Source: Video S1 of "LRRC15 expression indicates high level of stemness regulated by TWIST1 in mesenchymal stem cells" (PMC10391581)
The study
The authors lower or raise TWIST1 in cultured mouse and human bone marrow mesenchymal stem cells (MSCs), to test what it does for their stem cell properties, and look for a surface marker that could be used to judge the quality of living MSCs.

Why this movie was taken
It is the control half of a pair of time-lapse films; the other film shows cells treated to knock down TWIST1. Here human MSCs received scrambled control RNA (the methods describe a control GapmeR oligonucleotide for human cells). The file was matched to the control film from file order, as the frames carry no label. One field of adherent cells in a single panel, in greyscale transmitted light that looks like phase contrast; no fluorescent marker or colour code. The film covers 24 h of observation, speeded up. Frame interval, time after transfection and scale are not given, and no clock or scale bar is visible.

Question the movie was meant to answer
How do control-treated MSCs behave over the observation period, in movement and in cell number, as a reference for the TWIST1 knockdown cells?

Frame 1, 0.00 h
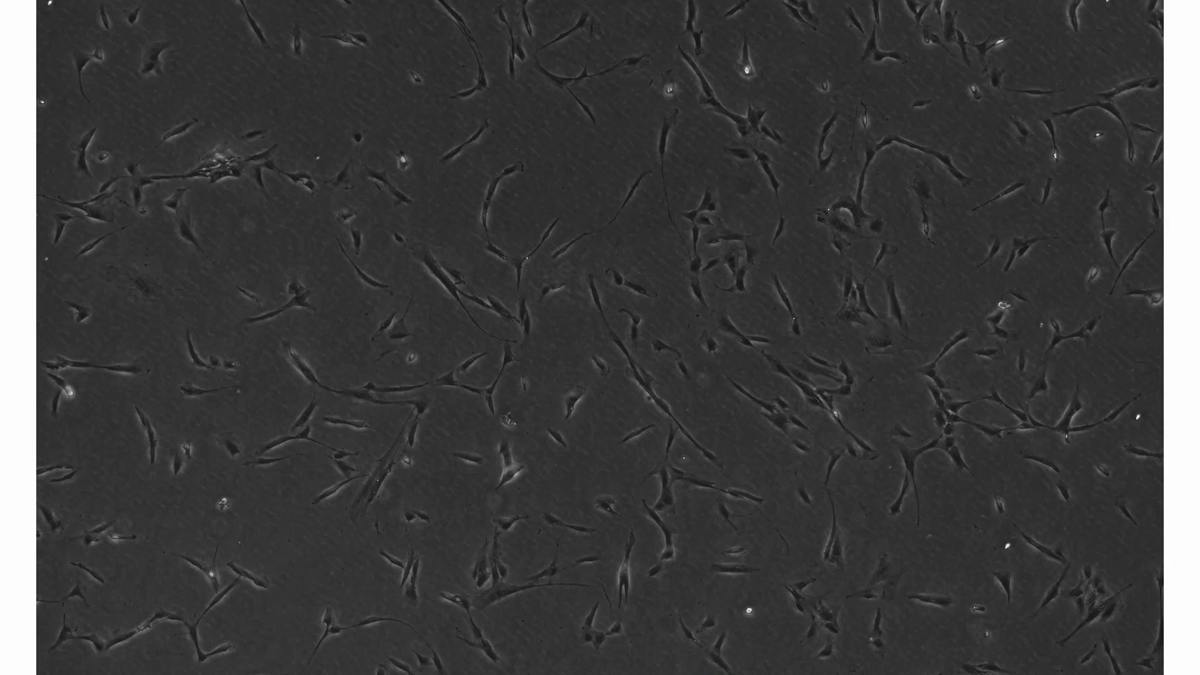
These are human bone marrow mesenchymal stem cells, stromal progenitors that grow attached to plastic and can give rise to bone, fat and cartilage cells. Each crawls by pushing out an actin-rich front, gripping the surface through integrins and pulling in its tail with myosin; to divide, it rounds up, splits and respreads. TWIST1, a transcription factor, is known from other work to help keep such cells proliferative and undifferentiated. These cells received control oligonucleotide, so TWIST1 should be near its normal level, and their movement and change in number set the baseline for the knockdown.

The culture is now sparse and well attached. Most cells are slim spindles with one or two long processes, the polarised shape of cells able to migrate, and wide bare areas leave them room to move and multiply. Many touch end to end in chains and branched clusters, so contact may already steer them. The population is mixed: a few cells are broad and thinly spread, one with lengthwise streaks that are probably stress fibres, and may be older or slower-cycling. Scattered rounded, phase-bright cells could be in mitosis, loosely attached or dying; only their later behaviour can tell. A single frame shows neither speed nor division rate.

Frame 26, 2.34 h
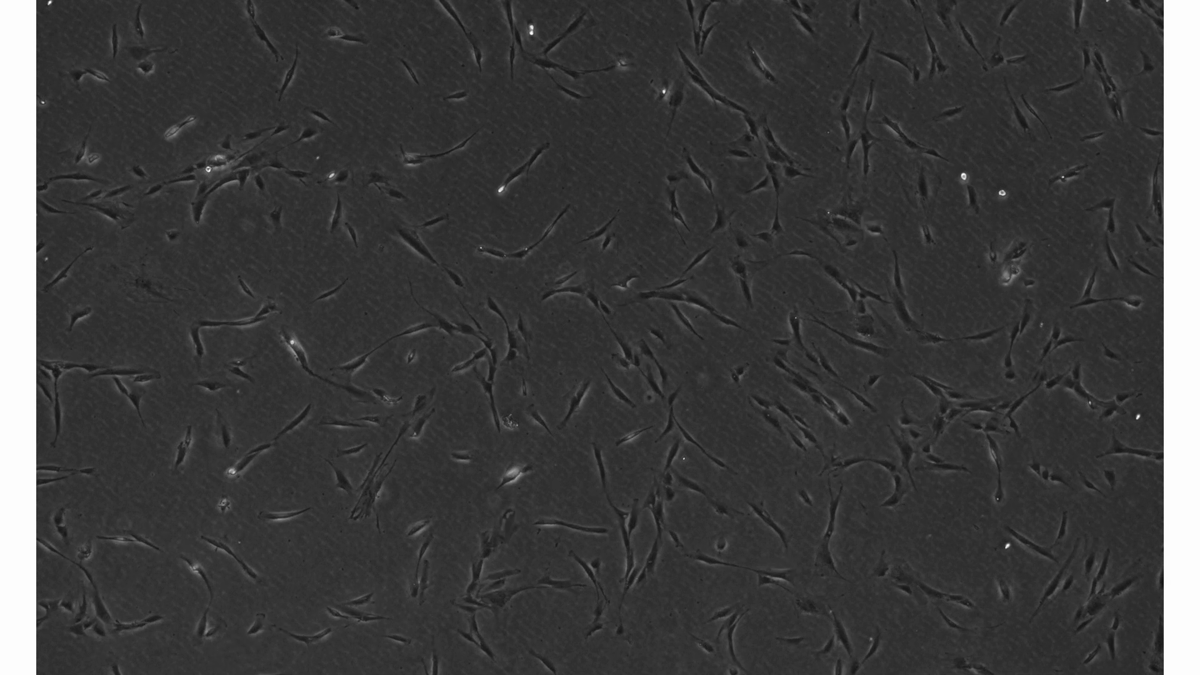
The spindle-shaped MSCs are actively migrating and keep exchanging neighbours. Long chains have come apart and re-formed: the arched chain in the upper right has separated into single spindles and short strings, while cells below it have linked up anew. Contacts therefore seem to be brief, perhaps letting cells guide one another without locking them together. Such turnover needs continual adhesion assembly at the front and release at the tail. The broad, thin cells, including the streaked one, hardly move, as expected if large, stable adhesions hold them down.

Some phase-bright rounding now looks mitotic. In the aligned group right of centre, compact bright cells appeared and were gone within about half an hour, with only flattened cells left there, and a tight bright doublet at the upper edge is probably a cell splitting. Without DNA label or tracked daughters this stays likely, not proven, and a net rise in number is not yet clear. The bubbly, phase-bright clump on the right could instead be stressed or dying cells.

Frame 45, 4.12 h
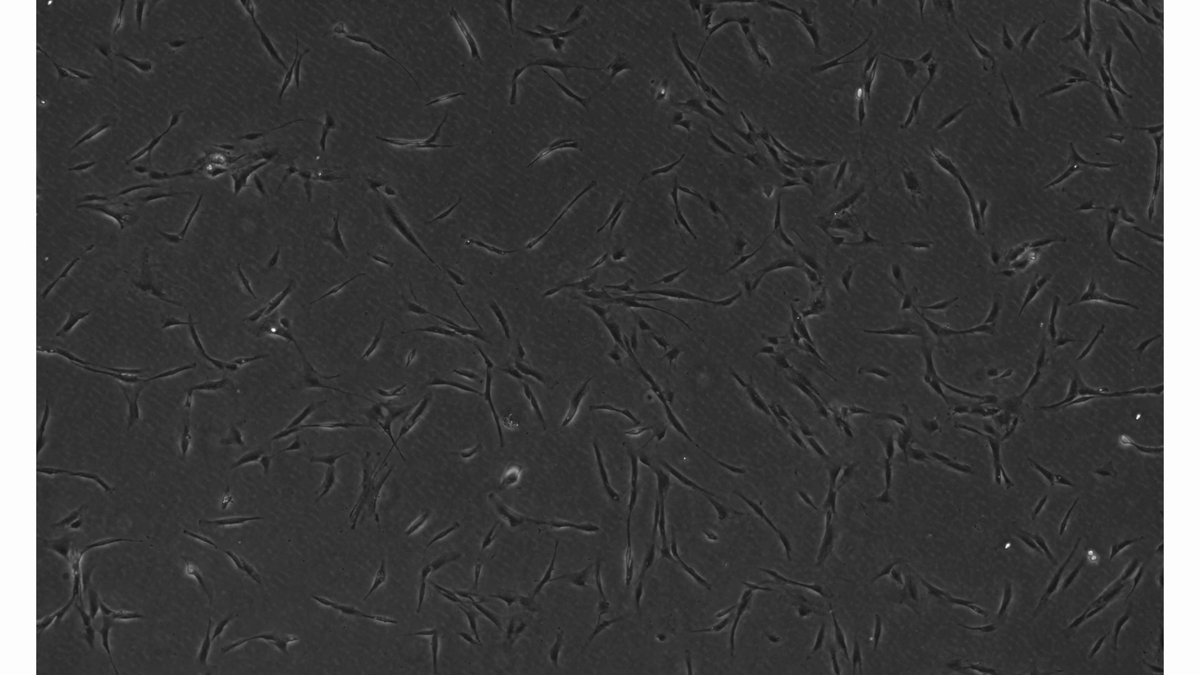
The control MSCs keep migrating and are probably dividing, since several cells pass through brief rounding. The two compact, phase-bright cells in the upper right were gone in under an hour, leaving only flattened cells in that area. Near the lower left, one bright cell was followed by a bright pair, then only spread cells. That order fits a cell loosening its adhesions, splitting and respreading, though the daughters were not tracked and a rise in number is still not obvious.

Other bright bodies persist: a small ragged one on the left barely moves throughout, and the bubbly clump on the right remains, so these are more likely stressed cells, dying cells or debris than mitoses.

Contacts are still reversible. A triangular cell under the long chain at the left separated and later rejoined it, while that chain held together; a two-cell strand below broke into shorter cells. The streaked cell stayed in place as spindles moved around it, further support for strong anchorage.

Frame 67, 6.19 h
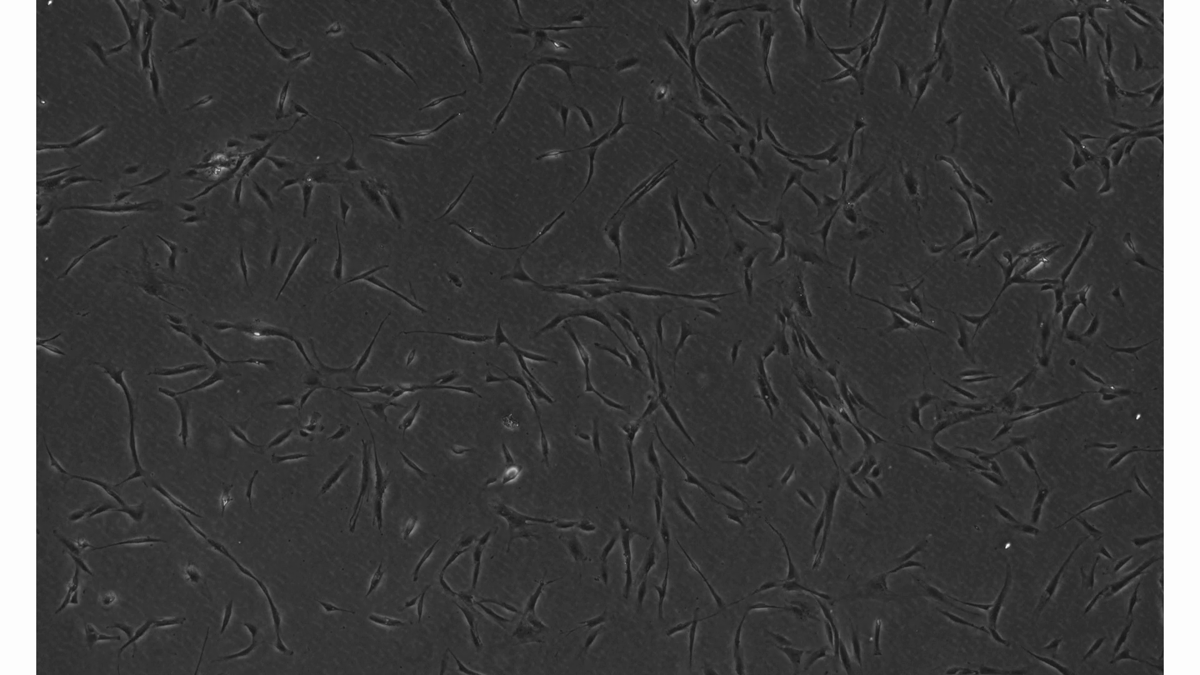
The control MSCs are still migrating and probably dividing, with several more brief roundings on the right side. Two cells there were round and phase-bright at 4.50 h and had flattened or gone by 4.78 h, the upper one after a two-part stage. Below them, a single bright cell at 5.53 h was two-part by 5.72 h and became an elongated bright group, while a tight bright doublet appeared nearby; by 6.19 h only spread spindles remained. This fits mitotic rounding, splitting and rapid re-adhesion, and about 1.3 times as many dark cell bodies can now be detected as at the start. The bright cell below the centre has stayed phase-bright and bulging since about 1 h while keeping short processes, far too long for a mitosis, so it is more likely poorly attached or ailing.

The streaked cell has come apart without rounding into two narrow cells lying side by side, so its streaks were probably partly the edges of overlapping cells. Contacts keep remodelling too: the left-hand chain that earlier held together has broken up, and a long diagonal strand now runs through the lower left. A two-cell strand in the upper right parted and rejoined. Spindles have gathered around the bubbly clump, perhaps using it as an attachment point, while broad cells nearby hardly moved.

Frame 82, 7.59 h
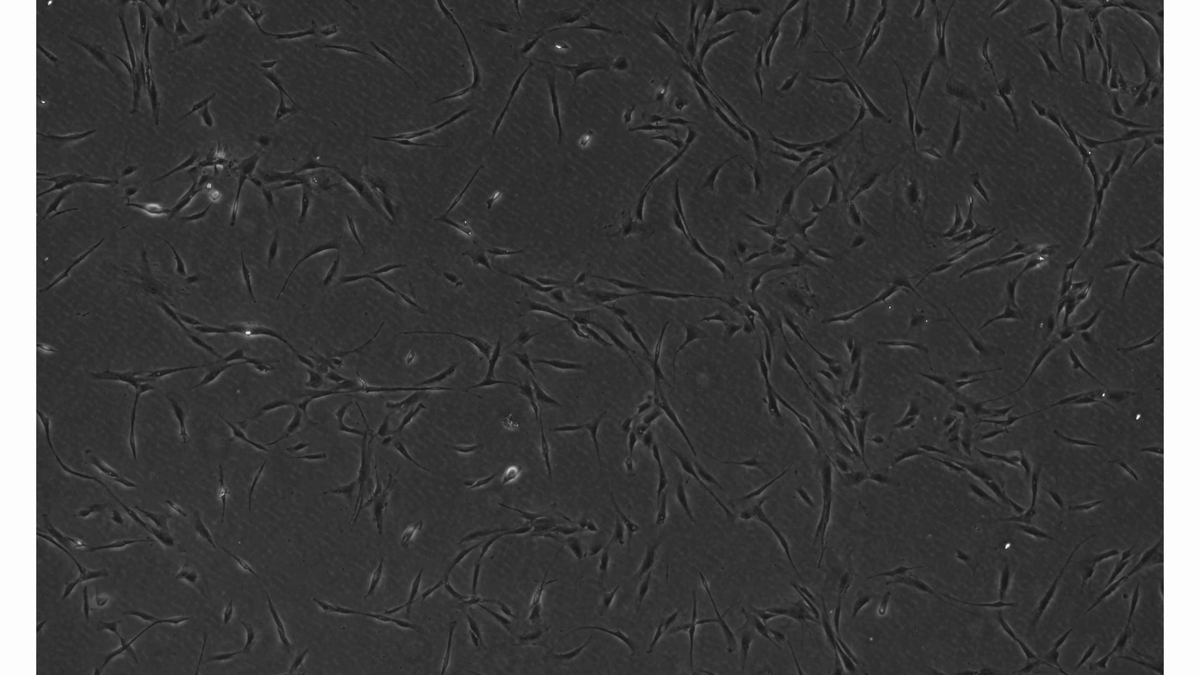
The control MSCs are still crawling and trading partners. At the left, a long spindle linked at its lower end to the diagonal strand branched at its upper end and joined a neighbouring chain by about 6.8 h, then let go below at about 7.1 h, and its freed tail hung as a shorter process. This fits rear adhesions releasing after a new front has formed elsewhere. The diagonal strand has also broken into separate spindles, so even extended links last only hours.

Below the left-hand chains, a cell that was flat at 6.47 h was round at 6.56 h, a bright doublet at 6.66 h and thin, flattened cells by 6.94 h, probably a division followed by quick respreading. Newly phase-bright cells at 7.59 h cannot yet be judged: an oval one above centre, and beside the upper-left clump a spindle that was flat at 7.41 h and has since shortened and brightened. The clump's own bright bodies have not moved and may be dying cells or debris. The two narrow cells that lay together as the streaked cell are still in place. Detected cell bodies are now about 1.4 times the starting number.

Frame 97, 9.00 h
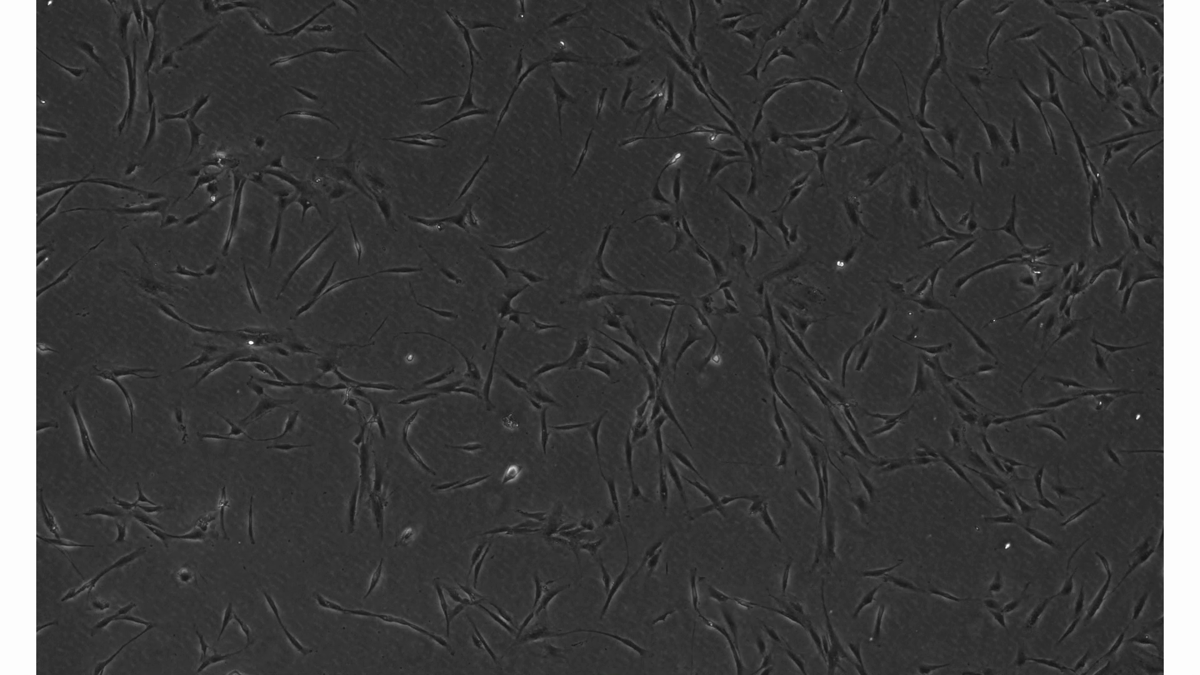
The control MSCs keep migrating, and one now gives the clearest division sequence so far. Beside the upper-left clump, the shortened bright spindle became a smooth sphere by 7.88 h, stayed round at 8.06 h, was two-part by 8.16 h, and by 8.53 h was replaced by dark, flattened cells. This matches mitotic rounding, cytokinesis and quick re-adhesion within about an hour. A second cell between it and the clump rounded slightly later and was also two-part at 8.16 h, so neighbours here may have divided almost together.

In the lower left, a bright round cell at 8.34 h was two-part at 8.53 h and gave way to a cluster of short, flat cells by 8.81 h, probably another division. The oval cell above centre had flattened by 7.88 h, so its rounding was also brief. About 1.4 times as many cell bodies are now detected as at the start, so the divisions seem to be adding cells.

The branched spindle at the left has released its link to the neighbouring chain and drawn in its arm, probably by actomyosin contraction as adhesions let go. The former streaked pair remains in place.

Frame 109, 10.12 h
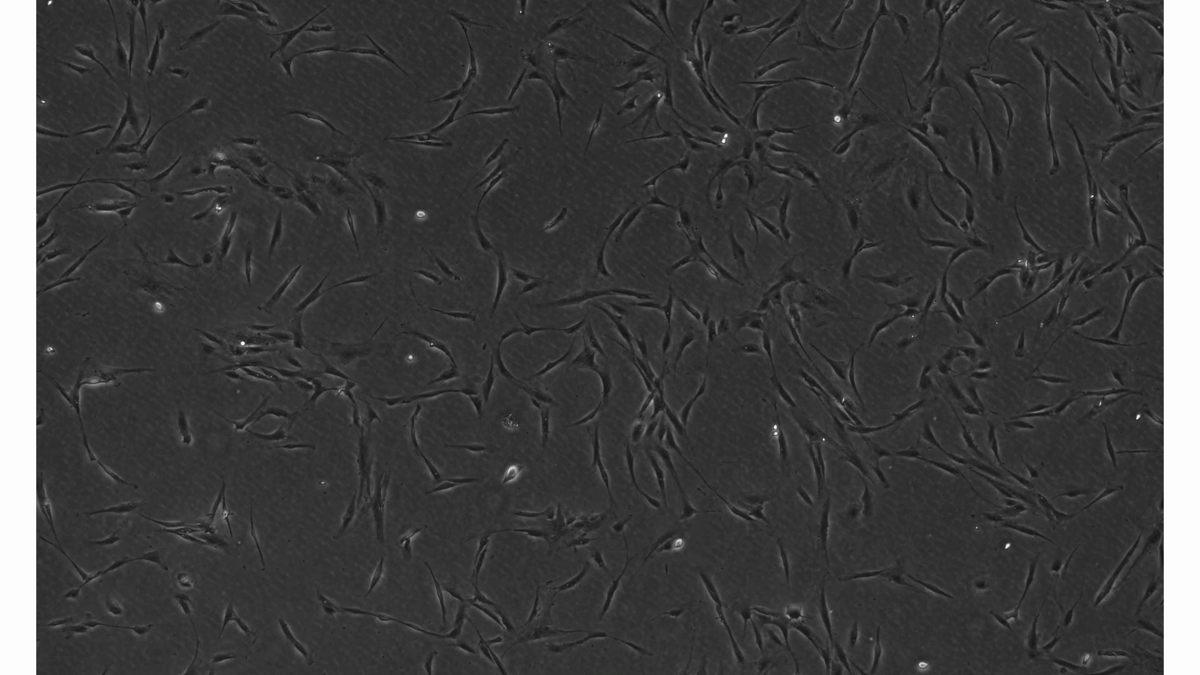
The control MSCs still migrate and probably divide, with rounding now spread across the field. In the upper right, a cell was an oval at 9.19 h and two-part at 9.38 h, and only flattened cells remained by 9.56 h. Above centre, another stayed round at 9.56 and 9.75 h, narrowed by 9.94 h and was gone by 10.12 h. Both sequences fit mitotic rounding, splitting and fast re-adhesion. At 10.12 h several spheres and two tight doublets are visible. Two spheres on the left were still spindles at 9.94 h, so these cells rounded within minutes, but their fate is unknown. Detected cell bodies are about 1.45 times the starting number.

At the left, a branched spindle withdrew its downward arm, became compact and brighter, and kept a sideways process without yet becoming a sphere. This may be contraction during repolarisation or the first step of mitotic rounding. Its two side-by-side neighbours slid into an end-to-end strand that touched it, parted at 9.94 h and rejoined by 10.12 h, so contacts can re-form within minutes.

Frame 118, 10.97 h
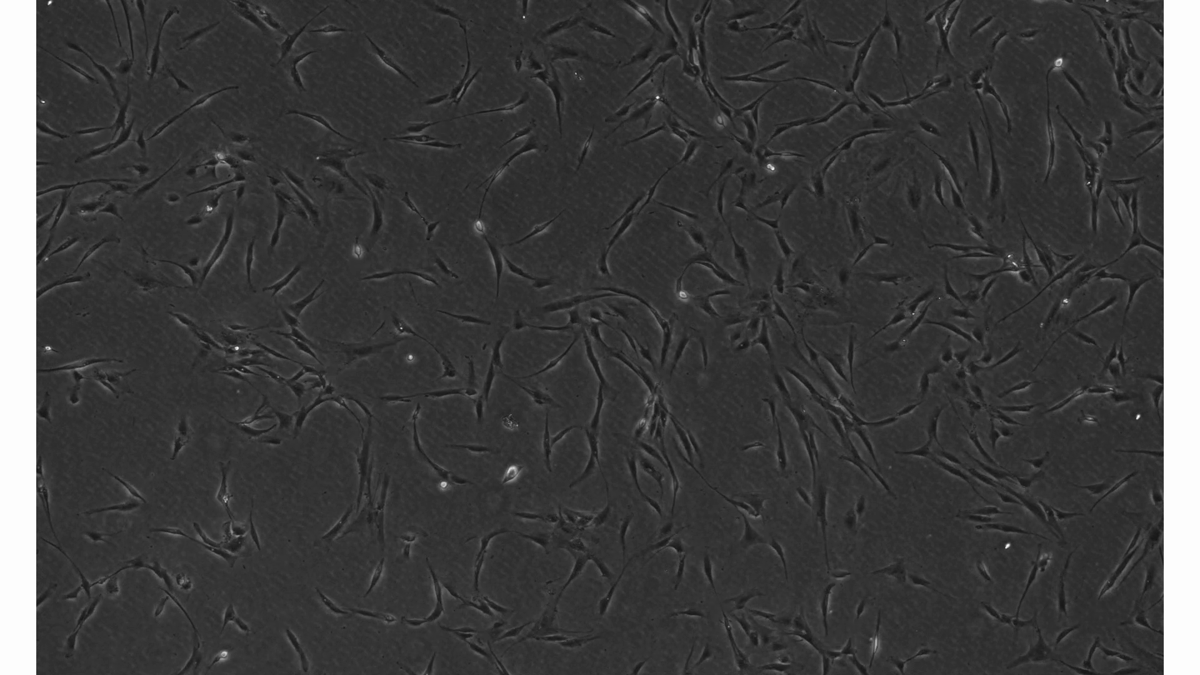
The control MSCs keep entering and leaving rounding, and cells left unjudged last time now fit division. Of the two spheres on the left, one lengthened by 10.41 h and approached the nearby cluster as a flat spindle; the other stayed round until 10.41 h and had opened into two joined cells by 10.69 h. Both tight doublets have also given way to flattened cells, and a new one inside the left-hand cluster at 10.69 h was gone by 10.88 h. The compact branched spindle rounded by 10.22 h, became a bright doublet at 10.31 h and then several short cells, so its contraction led into division. The strand hanging from it broke up again.

One cell took another path. A small, stalked cell at the left margin, almost motionless for hours, broke into bright blebs by 10.22 h and left only a shrunken body, so it probably died by apoptosis.

Near the upper-left group, a spindle narrowed and brightened from 10.31 h and rounded by 10.97 h, probably losing adhesions as its cortex tensed. Other newly round cells sit against long processes; these may be retained mitotic tethers or neighbours. Detected cell bodies are now about 1.5 times the starting number.

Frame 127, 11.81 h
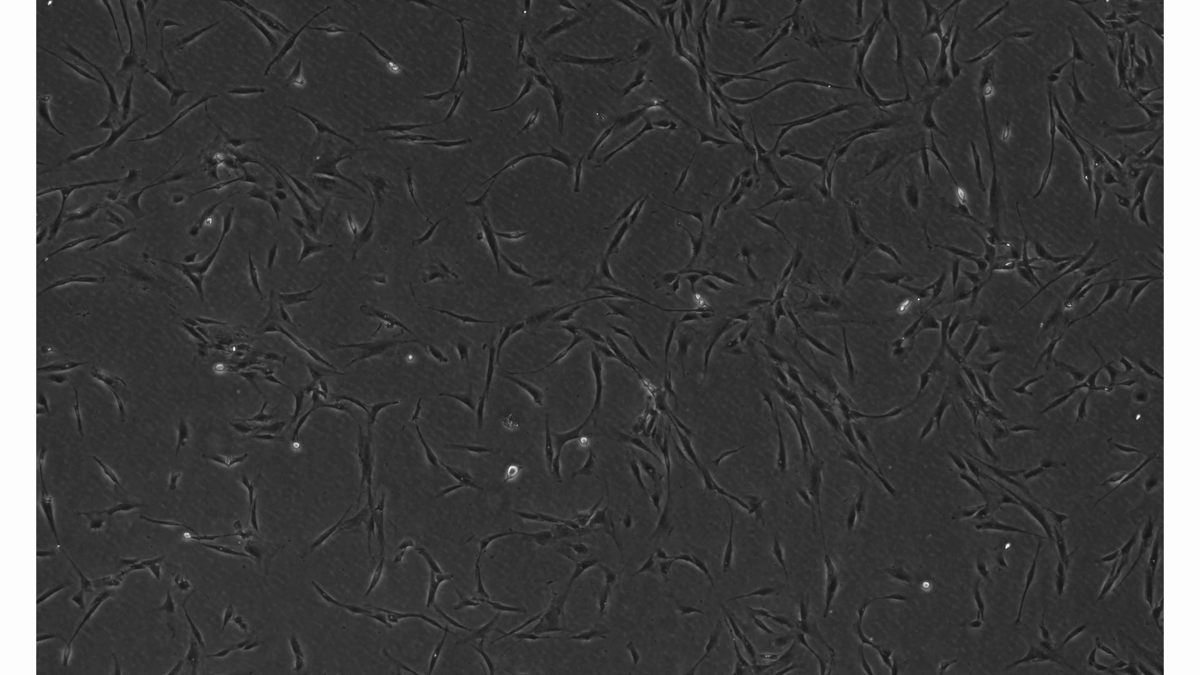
The control MSCs are passing through division asynchronously: nearly all the cells rounded at 10.97 h have flattened, and a different set has rounded elsewhere. In the upper centre, one cell rounded by 11.06 h, was a tight doublet at 11.25 h and short, flat cells by 11.44 h. Just below the centre of the field's upper half, a round cell became a doublet by 11.06 h and had spread by 11.25 h. Splitting and regripping can thus take only minutes, probably as cortical tension falls and integrin adhesions reform.

Right of centre, two adjacent spindles rounded in turn, one by 11.44 h and the other by 11.81 h, suggesting that neighbours are not synchronised. Of the round cells beside long processes, the upper-right one flattened by 11.25 h while the process persisted; that process already belonged to a neighbouring spindle before the rounding, so it was not only a tether.

Such turnover should raise cell number, and about 1.7 times as many cell bodies are now detected as at the start. The bright cell below centre has drawn in almost all its processes and become a sphere after more than ten hours of being phase-bright, again unlike a mitosis.

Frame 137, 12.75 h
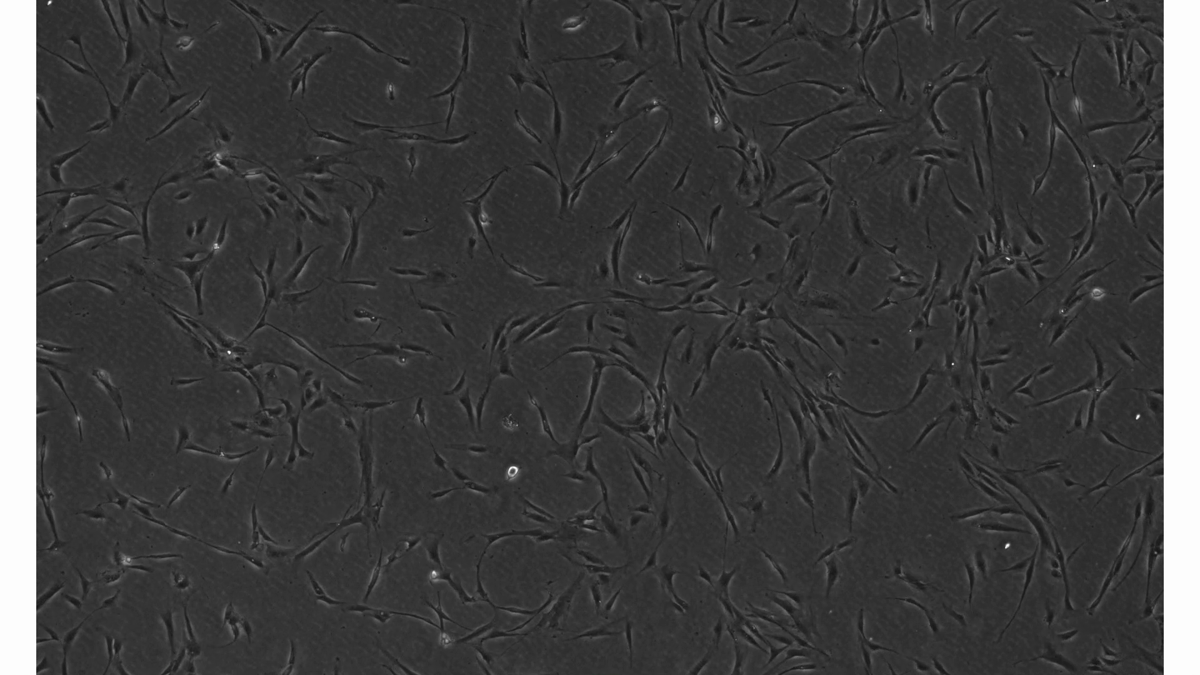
The control MSCs keep dividing out of step while they regroup into new strands. The two spindles right of centre that had rounded in turn are both flat by 12.28 h. In the aligned stream just below them, two neighbours were spheres together by 12.00 h, but the upper one was spreading by 12.28 h and the lower only by 12.47 h, so even cells that round together exit separately. Farther right, a cell became oval by 12.00 h, compact by 12.09 h and was replaced by flat cells by 12.28 h. That is short: in other cultures of human marrow stromal cells, daughters are still spherical half an hour after rounding begins (PMC13473582). Probably only the roundest phase stands out here.

Migration continues to redraw contacts. The arch above centre has parted and spindles there now meet in a V, while scattered cells on the right have gathered into a loose vertical file, perhaps aligning along one another. The former streaked pair stays in place, one of its cells now a long, straight ribbon. The bright cell below centre remains rounded. Detected cell bodies are about 1.7 times the starting number.

